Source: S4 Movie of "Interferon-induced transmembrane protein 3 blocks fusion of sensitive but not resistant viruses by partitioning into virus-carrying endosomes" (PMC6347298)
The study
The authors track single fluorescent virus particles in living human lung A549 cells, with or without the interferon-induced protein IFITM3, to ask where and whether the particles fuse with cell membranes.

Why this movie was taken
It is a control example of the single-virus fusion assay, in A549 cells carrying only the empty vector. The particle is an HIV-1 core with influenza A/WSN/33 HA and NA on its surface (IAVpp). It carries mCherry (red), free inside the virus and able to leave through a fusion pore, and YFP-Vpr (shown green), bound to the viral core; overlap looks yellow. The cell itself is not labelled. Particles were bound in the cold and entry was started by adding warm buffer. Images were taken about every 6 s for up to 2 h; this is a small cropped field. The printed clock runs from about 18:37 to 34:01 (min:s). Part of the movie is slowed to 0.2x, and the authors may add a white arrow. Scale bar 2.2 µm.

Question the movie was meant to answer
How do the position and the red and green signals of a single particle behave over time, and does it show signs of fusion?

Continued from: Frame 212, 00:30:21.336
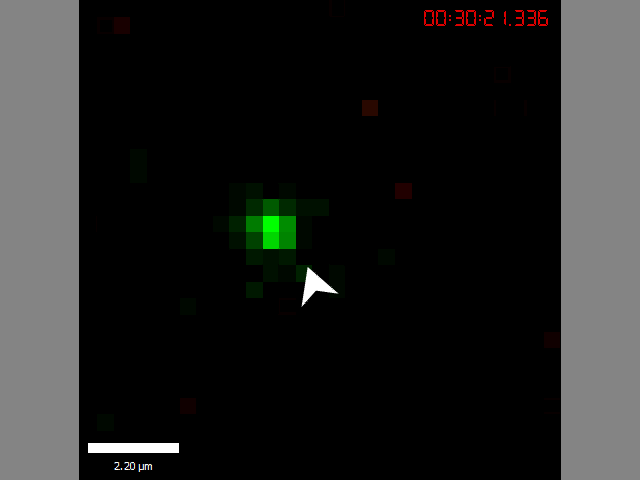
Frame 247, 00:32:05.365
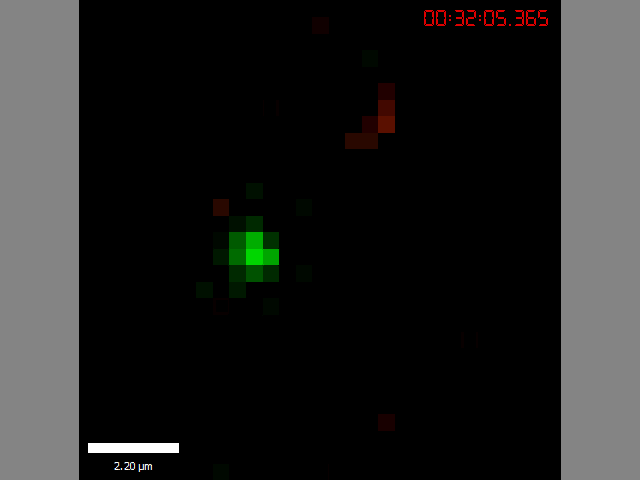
The fusion outcome holds: nearly two minutes after losing its mCherry, the particle still shows only YFP-Vpr. Such lasting loss is what the earlier flickers lacked and fits contents lost for good, probably diluted through the cell. The persistent YFP-Vpr punctum indicates that most Vpr is still with the core.

The core stays nearly in place until 30:53, moves about 1.2 µm in 8 s by 31:01, then makes mostly small steps of 0.1-0.5 µm. It may be in the cytosol but still held near its endosome, or moving with nearby cytoplasm; cell or stage drift is also possible. YFP-Vpr stays raised until 30:37, then looks dimmer and broader from 30:41 to about 31:17 and compact again by 31:41. That blurring is mainly focus, but once compact the punctum's total signal is still roughly a fifth below its level just after release. This could be Vpr starting to leave the core, which in A549-derived and other cells takes minutes after fusion (PMC4625717), or bleaching; the change is too small to decide.

A faint mCherry structure, clearest from 31:17, lies over 4 µm away without clear YFP-Vpr. It is probably a separate endosome or dim particle, perhaps the one that left earlier, since released mCherry should not regather into a spot.

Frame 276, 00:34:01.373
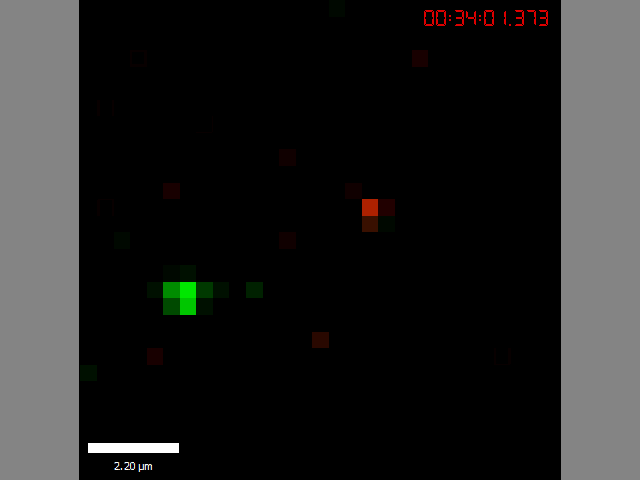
The fusion outcome holds to the end: almost four minutes after losing its mCherry, the particle still shows a single YFP-Vpr punctum, and no mCherry returns to it. The punctum is slowly losing signal, however. Brief dips at 32:21 and 33:41-33:45 recover within seconds and look like focus, but even when compact and bright at its centre its total YFP-Vpr is now about 40% below the level just after release. That is roughly 12% per minute, against about 3% per minute before release, so bleaching at the earlier rate does not explain it. In A549-derived and other cells, fused HIV-core particles shed YFP-Vpr over minutes without photobleaching (PMC4625717), so gradual Vpr shedding is the likely cause; change of depth could add to it.

The core travels more than before, about 2 µm overall. Its largest step, about 1.6 µm in 4 s between 33:05 and 33:09, is as fast as the runs before release, and the faint mCherry structure makes no matching move, so drift does not explain it. The core could be pulled by motors or dragged by an organelle, or still sit on a moving endosome.

The mCherry structure brightens at 33:21 without clear YFP-Vpr and stays over 4 µm away, supporting a separate object. Overall, this vector-cell particle kept its contents through repeated transport, then lost mCherry in one step during a pause, most likely by full fusion.

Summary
HA binds the pseudovirus to the A549 cell, which most likely carries it into an acidifying endosome. From other work, acid refolds HA to drive hemifusion and then open a pore. Free mCherry should escape through that pore, while YFP-Vpr at first stays with the core.

From 18:37 to 20:45 two particles swing back and forth, about 1.1 to 6.4 µm apart. Solo runs (about 19:37 and 20:45) and opposite movements suggest separate endosomes, probably pulled by motors. The mCherry-rich particle loses about a third of its YFP-Vpr from about 20:17 with mCherry unchanged, and leaves the field by 20:53, still bright in mCherry. The Vpr-rich particle wanders on with both labels and repeatedly touches a small mCherry structure (22:17, 22:37, and much of 23:49 to 24:45), parting from it with both labels. It nearly stops from about 29:13. Its YFP-Vpr rises by about a third from 30:01, and between 30:05 and 30:09 its mCherry disappears for good. YFP-Vpr persists to 34:01 as one punctum but fades by about 40%, while the core moves about 2 µm in the last two minutes. A separate weak mCherry structure stays over 4 µm away.

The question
The movie answers this clearly for label behaviour and strongly, but not completely, for fusion. The Vpr-rich particle carries both labels through repeated transport (18:37 to 30:05), with only brief flickers. It then loses mCherry in one step while nearly still, and remains a YFP-Vpr punctum for almost four minutes (30:09 to 34:01). The frames at 25:37 and 34:01 show the contrast; those at 30:05 and 30:09 bracket the event. Full fusion is the best reading: defocus should dim both labels, and a virus broken inside a closed endosome should leave an mCherry spot and no brighter YFP. A leaking endosome is not excluded, and the unlabelled cell hides the compartment. In the same kind of vector cell, release was not detected when acidification was blocked (PMC3974867). The mCherry-rich particle's fate is unknown. One particle cannot give a fusion frequency.

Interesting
1. YFP-Vpr brightens one or two frames (4 to 8 s) before mCherry leaves, while mCherry is unchanged. A small pore may first let the viral interior return to cytosolic pH and only then widen enough for protein. YFP recovery at pore opening is known for related viruses (PMC3739801), and a particle in another movie of this study (an inactive-IFITM3 cell) shows a similar order. Confidence is low to moderate: the signal is partly saturated, and other influenza pseudoviruses kept their interior unquenched (PMC10406333). Faster, unsaturated imaging with a ratiometric pH sensor in the core could test it.

2. Release occurs during a pause, in one frame interval (about 4 s). A tethered or mature endosome may favour fusion. Confidence is high for the timing, low for any link to pausing. Many tracks and Rab5/Rab7 or microtubule labels could test it.

3. After release YFP-Vpr fades about four times faster than before, and the core still makes fast moves, the largest about 1.6 µm in 4 s (33:05 to 33:09), along nearly the same line as before release. Gradual Vpr shedding from fused cores, known from other work (PMC4625717), would explain the fading; motor transport, or a core still held on its endosome, would explain the movement. Confidence is moderate for shedding, low for the transport mechanism. A second core label, an endosome membrane label, galectin-3 and nocodazole could separate these.

